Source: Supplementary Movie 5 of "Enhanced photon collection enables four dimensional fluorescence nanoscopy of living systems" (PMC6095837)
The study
The authors build a microscope that uses patterned light to switch reversibly switchable fluorescent proteins on, off and read them out, and test it on living cells and tissues.

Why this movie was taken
It is one of several time-lapse examples of living cells. The caption gives no details. From the text and the images it most likely shows cultured epithelial cells (U2OS or PtK2; which one is not stated) expressing LifeAct-rsEGFP2, a switchable fluorescent label for actin. The colour scale (black, blue, white) shows signal intensity, with white brightest. The film opens with one large field and ends with two side-by-side fields, probably other cells or regions; the printed frame number restarts, so the file seems to join separate recordings. The counter gives frames, not time. The opening part may be the recording in the paper with 45 frames, each acquired in 3.9 s, over about 3 min; the timing of the two-field part is not given. Scale bars 5 µm.

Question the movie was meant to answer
How is actin arranged in these living cells, does it change over repeated frames, and does the image quality change?

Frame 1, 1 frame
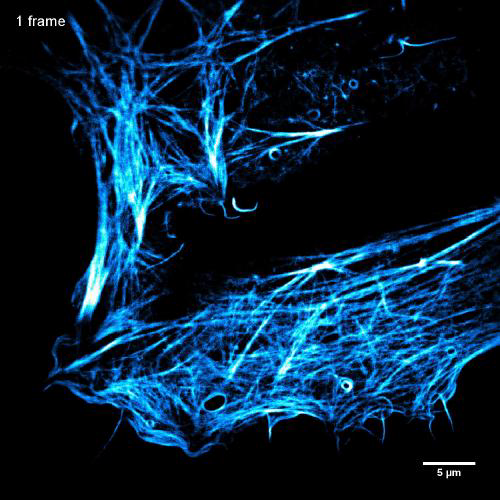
These cells are held in shape by actin, a protein that polymerises into filaments which myosin II and crosslinkers gather into contractile bundles, while new filaments grow at the membrane to push it outward. LifeAct-rsEGFP2 binds filamentous actin, so its brightness roughly reports how densely filaments are packed. The recording asks whether this network remodels over repeated imaging, and whether the label survives the switching well enough to show it.

At the start, the actin is organised for tension and adhesion. Thick stress fibres converge and end in bright, tapered tips, probably at focal adhesions, though no adhesion marker is present. Between them the lower cell, or cell region, holds a dense mesh of finer filaments crossed by straight bundles. Its free margin is scalloped, with curved bundles spanning between projecting points, as expected of a contractile edge pulled between anchor sites. Thin spikes beyond it could be filopodia or retraction fibres; only their movement can tell. Several actin rings, some about 1 µm across and one larger oval, probably coat vesicles such as macropinosomes, although podosome-like rings are possible. The dark gap may be cell-free substrate or cell lying outside the focal plane, so I cannot say whether this is one cell or two.

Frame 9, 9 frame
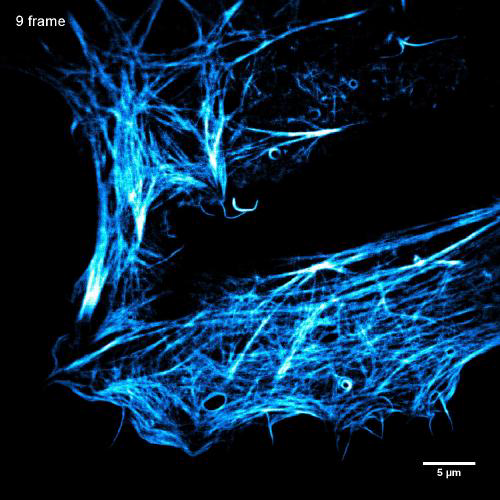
The cell keeps its load-bearing actin in place while the finer actin around it turns over. The thick stress fibres, their bright tips and the scalloped edge bundles hold position, as expected of crosslinked bundles whose ends stay anchored under tension. Between them, thin filaments in the mesh and in the sparse upper region shift, fade or appear, probably through a mix of polymerisation, disassembly and myosin-driven sliding, though small movements in depth could contribute.

The spikes on the free margin now separate by behaviour. One shows first as a short segment detached from the edge, and by frame 5 is a continuous strand about 3 µm long. Its middle is visible before its base, so it probably swings into focus rather than growing out from the edge. The leftmost spike swings, its faint tip travelling about 2 µm while its visible length shrinks, and a third barely moves, so retraction fibres remain possible for some. At the upper cell's tip, a curved filament reaches the neighbouring hook by about frame 7 and keeps touching it, or overlapping it in depth. The larger rings persist, showing stable actin coats over this interval without settling their identity. LifeAct-rsEGFP2 shows no obvious overall fading, so these local changes are unlikely to be bleaching.

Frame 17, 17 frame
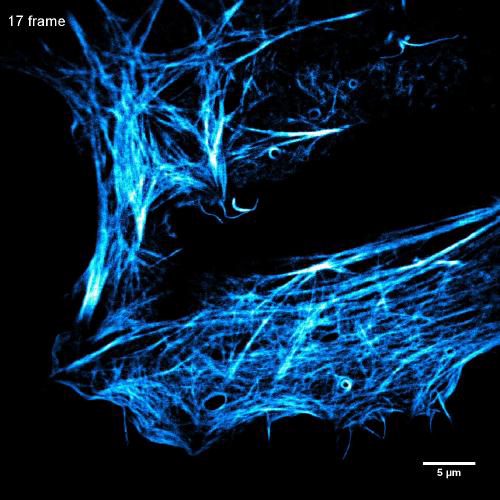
The cell keeps its tension-bearing frame anchored while the flexible actin at its edge moves. The converging stress fibres and scalloped margin bundles hold their layout to within about 0.1 µm, so contraction and anchorage appear balanced over these eight frames (about half a minute if the 3.9 s rate applies). Filaments in the fine mesh shift only slightly.

The leftmost spike on the lower margin pivots steadily about its base, its tip moving roughly 0.2 µm per frame and about 1.6 µm in all. It now points nearly straight out and is still turning. Such a tip is unlikely to be firmly stuck to the substrate, which favours a filopodium or a detached retraction fibre, moved by medium flow, membrane forces or actin at its root. A thin curl at the tip of the upper cell region extends between frames 15 and 17, and the hook beside it changes from a squared U to a thicker crescent, probably by bending or turning in depth.

The rings persist. The brightest fibre tips look slightly dimmer although the fibres remain intact, so modest bleaching is possible.

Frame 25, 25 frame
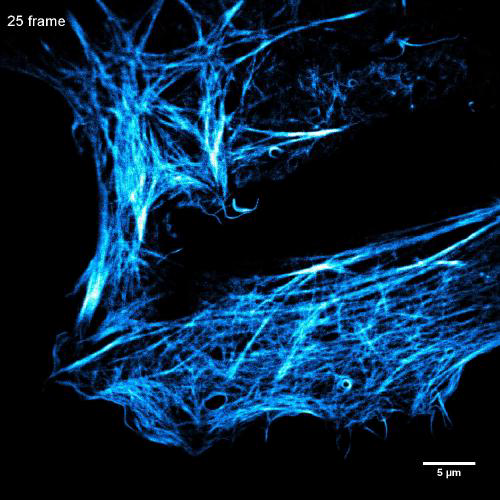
The cell keeps its contractile frame anchored while thin, lightly loaded actin continues to rearrange. The thick stress fibres, their tapered ends and the scalloped margin stay in place, as expected if their tension is still balanced by firm anchors.

In the sparse upper region, short filaments and curved patches become more conspicuous, and a few bright spots and a small arc appear near its outer edge. This could be fresh cortical assembly, or membrane-associated actin moving into focus. The small rings there become less distinct, and a brighter one nearby opens into a shorter arc. Coat disassembly or tilting could explain this, so the earlier impression of stable rings holds best for the lower cell region.

The leftmost margin spike finishes its swing: its outer part folds against the edge around frames 18–20 and then stays there, which suggests capture by the cortex or attachment. Such folding argues against a firmly attached, taut retraction fibre. The straight spike at the far end of the margin gains a second thin prong. At the upper cell's tip, a faint oblique link appears between the extended curl and the fibre tip. The fibres stay bright, but the brightest spots cover less area and grain begins to edge up, so slow loss of LifeAct-rsEGFP2 signal remains likely.

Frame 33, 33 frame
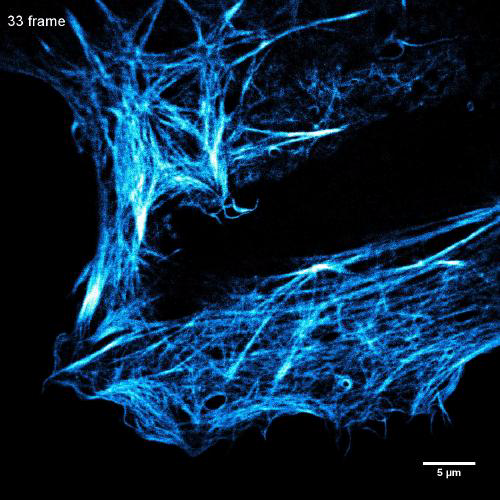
The cell's contractile frame stays anchored for another eight frames, with stress fibres, scalloped margin bundles and the lower cell's rings keeping their places, so anchorage still appears to balance myosin tension. Remodelling remains confined to thin, lightly loaded actin.

In the sparse upper region, a thin curved filament opens into a wider loop, and the small arc near the outer edge closes into a ring by about frame 29, roughly 0.9 by 0.6 µm. That could be actin completing a coat around a vesicle, or a curled membrane fold turning into the focal plane. At the upper cell's tip, the oblique link strengthens and a second short link forms between the fibre tip and the upright limb of the hook, so curl, fibre tip and hook now look like one connected outline. Overlap in depth could mimic contact. One spike on the lower margin shortens and bends, consistent with partial disassembly or tilting.

Grain rises across the cell and the cell-free gap while fibres stay bright, suggesting fewer photons with rescaled display. Preserved brightness therefore cannot argue against bleaching, and faint filaments lost in the mesh need not have disassembled.

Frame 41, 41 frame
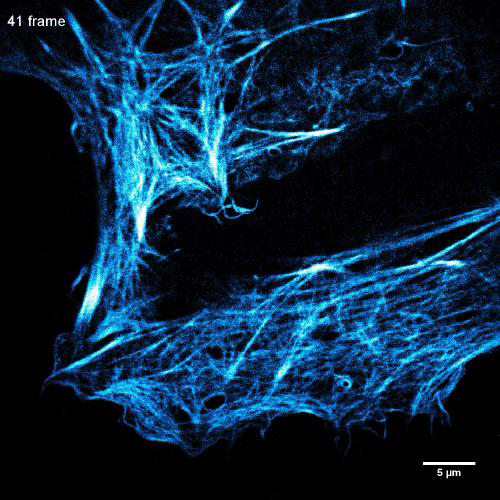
The cell holds its tension-bearing actin steady for another eight frames while only the thinnest structures move. The stress fibres, their tapered ends and the scalloped margin keep their positions, so the frame has stayed anchored through 41 frames (roughly two and a half minutes if the 3.9 s rate applies). That stability does not mean the filaments are static: subunits and myosin could exchange within a bundle without changing its outline.

At the upper cell's tip, the two curls still appear joined. This makes a brief chance crossing less likely, though lasting overlap in depth is still possible. In the sparse upper region, the wide loop looks narrower and fainter, probably through bending or tilting. One lower-margin spike changes from a simple hook to a folded outline, again fitting a flexible, poorly anchored protrusion. The lower cell's rings and oval opening persist.

Grain rises further, so the weakening of faint filaments is better explained by falling photon counts than by actin disassembly.

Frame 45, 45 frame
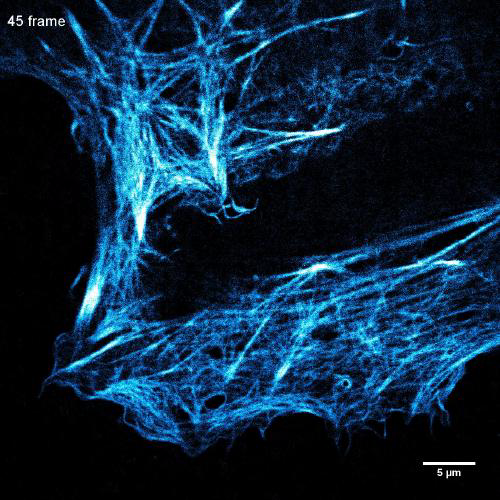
The cell keeps its contractile frame in balance to the end of this stretch, and almost nothing moves over four frames (about 16 s at 3.9 s per frame). The stress fibres, scalloped margin, oval opening and small ring in the lower cell keep their places. Bundles this stable, beside spikes that swung within a few frames, suggest that crosslinking and anchorage limit movement here, although filament exchange inside a bundle would be invisible.

The sparse upper region shows the only likely remodelling. Its short, bright filaments and patches become more diffuse while the curved loop nearby stays about as visible. A uniform loss of label would not easily single them out, so local disassembly or drift out of focus may add to the falling photon count I favoured last time. The joined curls and folded margin spike persist. Grain remains high, limiting what can be said about the finest mesh, but LifeAct-rsEGFP2 still resolves the main architecture.

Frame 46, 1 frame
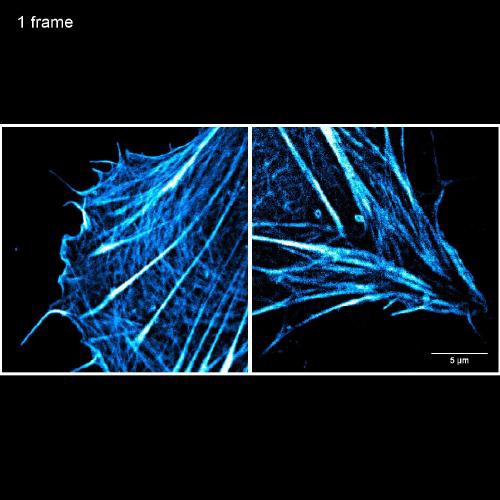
These are different cells or regions, so nothing here has remodelled from the previous frame; the count restarts and each field needs its own baseline.

In the left field, the cell arranges its actin as near-parallel stress fibres running toward a lobed margin. Several end in bright, tapered tips a few micrometres inside it, probably at focal adhesions. A fine mesh fills the space between them and continues to the edge, where short spikes and one bent process about 4 µm long project. These could be filopodia or retraction fibres, as before.

In the right field, two sets of bundles converge on a pointed corner, as expected where contractile tension is focused on a strong anchor. This could be a trailing tail or simply a stretched corner; only movement can tell. The thin strands beyond its edges are probably retraction fibres. Between the bundles, actin is sparse and includes two rings roughly 0.6 µm across, possibly vesicle coats like those suggested earlier.

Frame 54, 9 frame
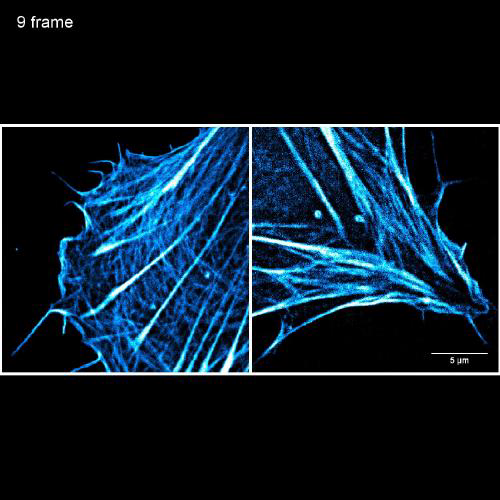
The cells keep their stress fibres anchored while protrusive actin reshapes the edge. In the left field, the straight shaft of the long process lengthens along its own axis, its tip advancing a little in every frame and about 1.1 µm in all while the arched base stays put. A shorter spike sprouts beside that base. A tip that advances without the shaft swinging is unlikely for an adherent retraction fibre, so a filopodium growing by tip polymerisation now fits better.

In the right field, the pointed corner does not withdraw, giving no support yet for a retracting tail. The margin just above it bulges by about 0.5 µm up to frame 6 and then eases back, a small, brief protrusion. Two spikes under the lower bundles swing in and come to lie along the margin by about frame 7, probably folding back or being absorbed into the edge, and a shorter one emerges nearby. A new spike, about 1 µm long, rises on the opposite side from around frame 6. The branched strand beyond the upper bundles stays fixed, as a taut retraction fibre would.

The two rings persist, though their centres look more filled. Curved filaments in the sparse interior give way to grain, so falling signal or defocus could explain their loss as well as disassembly.

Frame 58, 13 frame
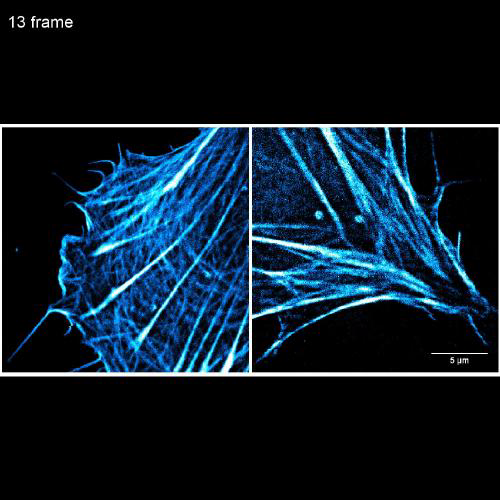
The cells keep extending protrusions from the edge while the tension-bearing bundles stay anchored. In the right field, the new spike beside the upper bundles gains about 1 µm. Its tip moves outward a little in every frame as the spike turns more upright. Such steady advance fits a filopodium, where formins or Ena/VASP probably add actin at the tip faster than the shaft is drawn back, although tilting into focus could add apparent length. The actin web at its base thins, which may expose more of the shaft.

A spike under the lower bundles lengthens slightly and swings toward the corner, so it is loosely attached. The corner holds its position, though its outermost actin dims, and still shows no tail retraction.

In the left field, the long process gains roughly another 0.5 µm, strengthening the filopodium reading, while the short spike at its base curls. The two rings persist, and rising grain makes their filled centres hard to interpret.

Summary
These cells balance myosin tension against anchored actin bundles while thinner, lightly loaded actin rearranges. In the first field, stress fibres and scalloped margin bundles kept their layout to within about 0.2 µm for 45 frames, about 3 min if 3.9 s per frame applies. Meanwhile the leftmost margin spike swung steadily and folded onto the edge by frame 20, and others split, bent or shortened by frames 25–41. At the upper cell's tip, a filament met a hook by about frame 7, and two further links joined curl, fibre tip and hook by frame 33. Short filaments and loops in the sparse region rearranged, though defocus may contribute.

In the second recording, stress fibres again held through 13 frames of unknown duration. In the left field, a straight process lengthened along its axis by about 1.7 µm, probably a filopodium. In the right field, two spikes folded onto the margin by about frame 7, and another rose from around frame 6 and gained about 1 µm between frames 9 and 13, while the pointed corner stayed put and a branched strand remained fixed. Focal adhesions and tip polymerisation are inferred, since neither was labelled.

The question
The movie answers partly. The arrangement is clear: frame 1 of each recording shows stress fibres, fine meshes, margin spikes and rings. Change is also clear at the margins (frames 1, 17, 25 and 41; frames 1 and 13 of the second recording), while thick bundles hold their layout. Turnover inside bundles cannot be seen, and LifeAct itself can alter stress-fibre dynamics at high expression in other cells [PMC6397297].

Image quality declines. Grain rises steadily from about frame 25 in the first field and more strongly in the right field than in the left one. Thick fibres stay resolved, but faint filaments become unreliable. Probable display rescaling prevents measuring bleaching, and without less-illuminated controls the movie cannot show whether imaging affected the cells.

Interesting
1. The oval in the lower cell keeps its dark centre while its bright rim fades into the surrounding mesh between frames 17 and 41, and the brighter round ring nearby dims at constant size. Vesicles may be shedding their actin coats, which would revise my reading of stable coats. Confidence is low because signal also falls. Dextran uptake, a membrane marker and z-stacks could test this.

2. The two rings in the right field partly fill in: in the first, the centre goes from about half to four fifths of the rim's displayed brightness by frame 13, and the second is too noisy to be sure. A faint dip remains. Closing coats or shrinking vesicles could do this, as could defocus or noise. Fast z-stacks with a membrane marker would separate these.

3. In both recordings, spikes swing sideways and end up lying along the cell edge. In other cells, filopodia that move sideways travel along the edge or toward the cell body and appear to link it to myosin activity [PMC2910478]. Something similar may happen here, but slack retraction fibres or medium flow could do the same. The folding is clear, its cause speculative. Imaging tip proteins such as VASP or myosin X, inhibiting myosin II, and varying the light dose would test these ideas.

